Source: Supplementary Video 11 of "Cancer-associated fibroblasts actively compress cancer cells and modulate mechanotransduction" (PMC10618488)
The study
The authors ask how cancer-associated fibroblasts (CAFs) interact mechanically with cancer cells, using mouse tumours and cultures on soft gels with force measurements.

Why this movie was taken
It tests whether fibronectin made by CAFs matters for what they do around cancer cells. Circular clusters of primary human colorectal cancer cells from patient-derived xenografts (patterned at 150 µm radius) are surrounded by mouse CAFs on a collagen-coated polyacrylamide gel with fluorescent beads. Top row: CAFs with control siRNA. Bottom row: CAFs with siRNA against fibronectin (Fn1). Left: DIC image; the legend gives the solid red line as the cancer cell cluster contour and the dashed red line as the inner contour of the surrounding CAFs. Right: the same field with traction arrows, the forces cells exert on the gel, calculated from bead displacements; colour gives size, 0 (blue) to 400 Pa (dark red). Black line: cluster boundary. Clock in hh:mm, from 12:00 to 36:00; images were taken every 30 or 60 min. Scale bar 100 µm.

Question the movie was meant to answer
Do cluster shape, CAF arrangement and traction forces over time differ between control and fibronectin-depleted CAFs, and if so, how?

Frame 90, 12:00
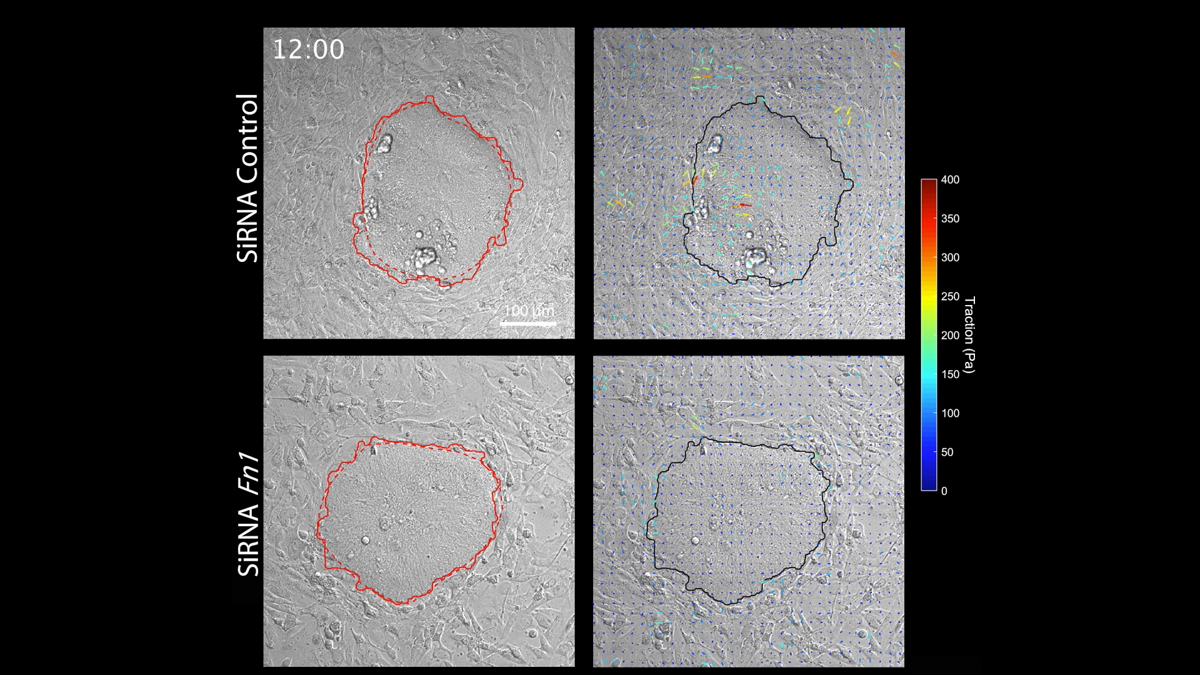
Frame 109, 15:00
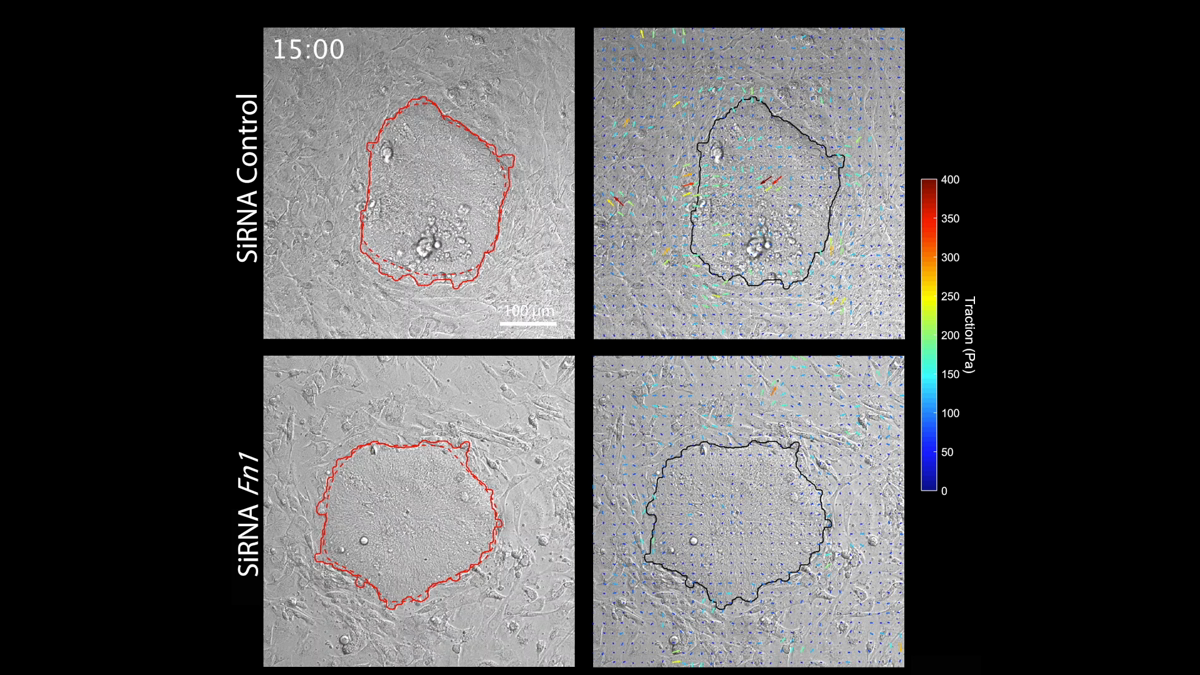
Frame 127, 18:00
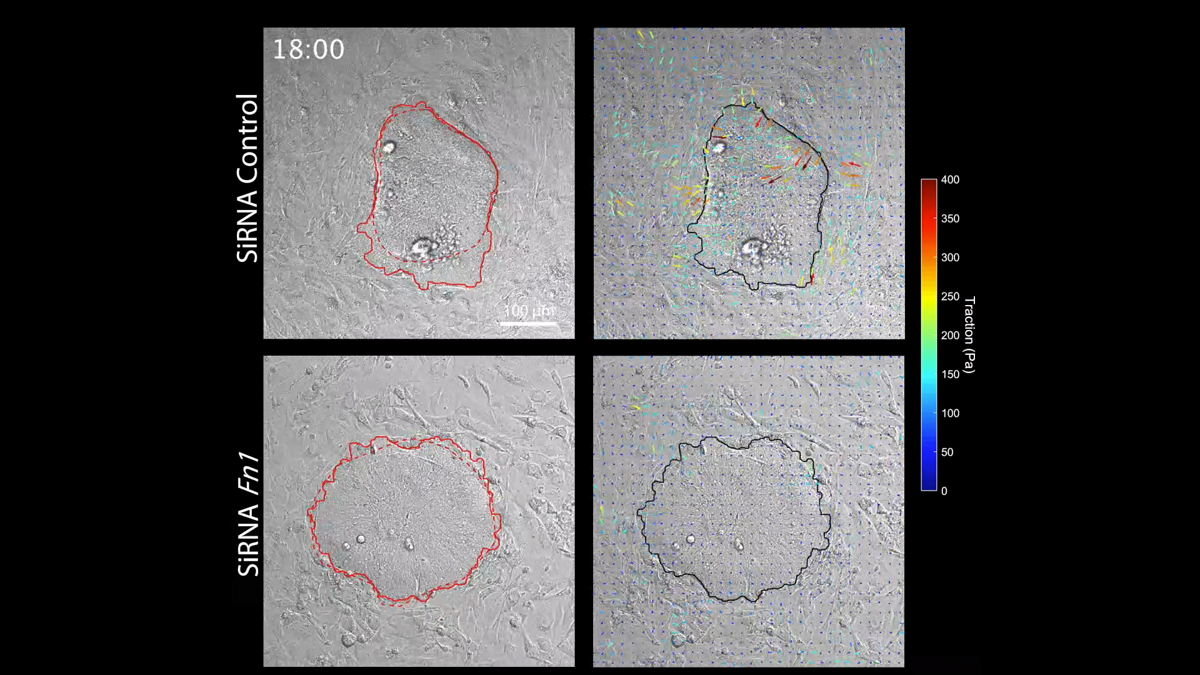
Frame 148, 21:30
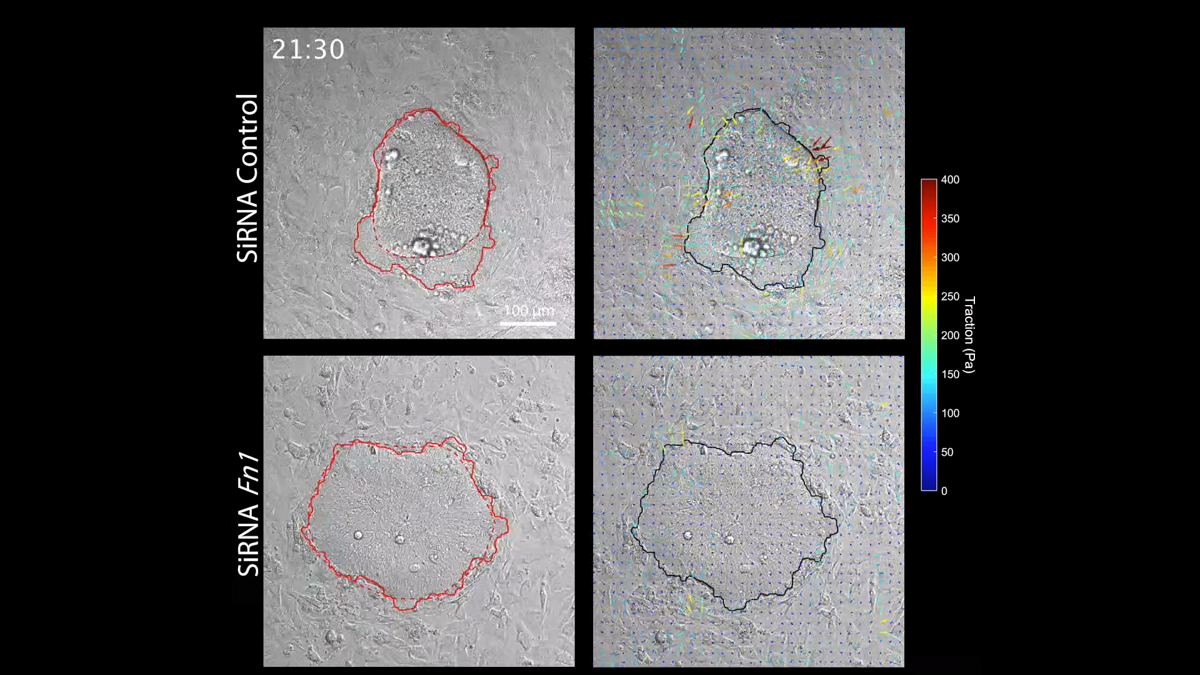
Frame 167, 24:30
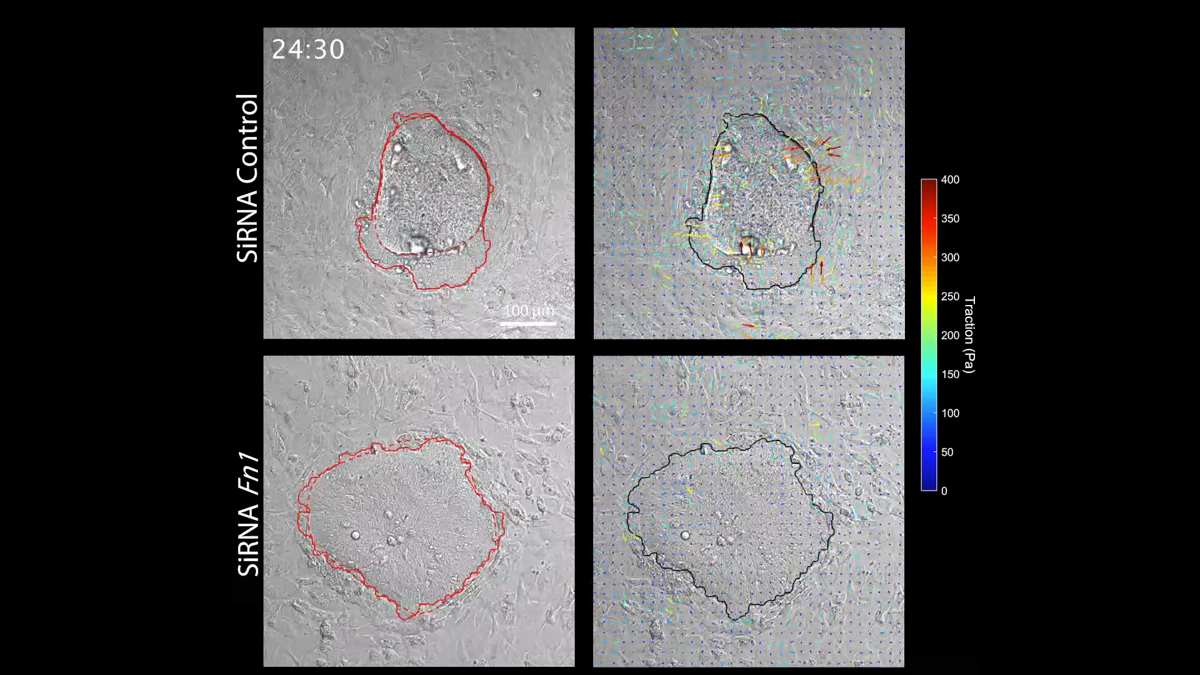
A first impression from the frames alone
CAFs overrun one end of the island but appear to drag in its side. Two bright bodies act as rough natural markers. The lower clump stays nearly fixed on the gel from 12:00 to about 29:30 while the CAF rim passes it: it starts inside the opening, sits on the rim around 24:30, and lies outside the rim on the flat fringe by 29:30. The upper left body instead shifts inward by a few tens of µm along with its flank. One CAF ring may therefore close in two ways, by crossing cancer cells that stay put and by carrying the edge inward. Loss of opening area would then overstate compression at the lower end. Inference: local cancer-gel adhesion, or fibronectin laid on top of the cancer cells, decides which mode occurs.

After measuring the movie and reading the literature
Fibroblast ring overruns one end, drags the rest
In one control island, fibroblasts closing over cancer cells left the island's edge behind at the lower end but brought it inward elsewhere, so the opening shrank by about half and the island's outline by about 30%; the bright clump first offered as evidence is probably loose and rolled outward across an almost still rim.

A ring of fibroblasts closing over cancer cells can slide over them or take them along. The first reader proposed that one control island does both, using two bright bodies as markers. The main marker fails, and direct motion of the cells is not settled; the outline of the island still shows uneven closure.

The lower clump moves about 30 µm inward by 28:00 while the rim advances about 52 µm and catches up with it. Then, from 28:00 to 31:00, it moves about 34 µm outward across a rim that shifts only about 4 µm, and breaks up. It is probably a loose group of shed cells. The upper left body moves about 23 µm inward with its flank to 24:00, after which its identity is unsure.

The authors' own two contours are a better test. In 3 of 8 sectors, all at the lower end, the ring advances while the cancer edge lags, ending with 30-88 µm of covered fringe. In the other 5 of 8 the two come in together, 1-12 µm apart. The count does not change with three choices of centre. The opening loses 51%, the cancer footprint 29%. Video 5 has the same split, and Video 2, with coloured cells, shows cancer cells under fibroblasts on one side. The single fibronectin-depleted island shows no large overrun, but it never closes, so it says nothing about cause.

Texture tracking inside the rim is mixed. In 17-22 h the lower sides move at about half rim speed and the right side near rim speed. But in 13-17 h the right side lags as much as the lower end, and in a second analysis the bottom and low-left kept up with the rim at 12-17 h. So the outer edge stays behind at the lower end, but whether the cells under the rim there stay put is not shown.

The paper already states that the ring slides on top and drives inward flow, concedes that symmetry is inaccurate and that closure can occur without multilayering, and pictures eccentric buds with cells left outside. Its readout for this experiment is ring area and traction. What remains is a modest caution: ring area is not footprint. A related study finds fibronectin is needed for fibroblasts to spread over cancer spheroids.

The deciding test is labelled cancer nuclei, with ring and footprint measured by sector in all 12 control clusters.

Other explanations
1. Only two debris bodies behaving differently: about 0.1. For: the clump is loose. Against: contour split and Videos 2 and 5 do not use the bodies.
2. Fringe cells actively spread outward under CAFs, adding to the gap: about 0.4 as a contribution. For: cluster edge grows at the bottom sector (r-squared +14 to +20%) and in Video 5 left. Against: cannot explain the ring's 55 µm advance; fringe texture is not trackable (r 0.1-0.14 after 16 h).
3. Uniform friction-driven flow as in the paper's model, with slip everywhere and only the outer edge differing: about 0.3. For: texture lags the rim on the right as well at 13-17 h. Against: 5 of 8 sectors end with gaps of only 1-12 µm, so little net slip there.
4. Tracing error alone: about 0.1. Against: also seen with labelled cells.
5. Drift or island shift: below 0.05; both contours would move alike, and three centres give the same 3 of 8.

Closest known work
PMC10618488 (source, opened) is nearest: same sliding, inward flow, eccentric buds and left-out lobes in figures. Left as new: only the sector count and the ring-against-footprint numbers for this island and Video 5. PMC10869726 (opened): fibroblasts spread over cancer spheroids under compressive stress; strongest fibronectin siRNA leaves under 5% of capsules enwrapped; 3D, no sector map. PMC4510701 and PMC4309897 (search openings only, not opened): purse-string and crawling closure of one epithelial layer.

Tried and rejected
Clump as gel-fixed marker: rejected. Fringe texture tracking: uninformative. Sub-pixel texture speeds inside the rim: mixed, early window against, 17-22 h for. Drift as cause: rejected. Dependence on my choice of lower sector or centre: tested, same 3 of 8 sectors. Fn1 siRNA row as absence control: shows no overrun but no closure either. Five literature searches, titles and abstracts only, gave no direct report of sector-wise overrun against carrying.

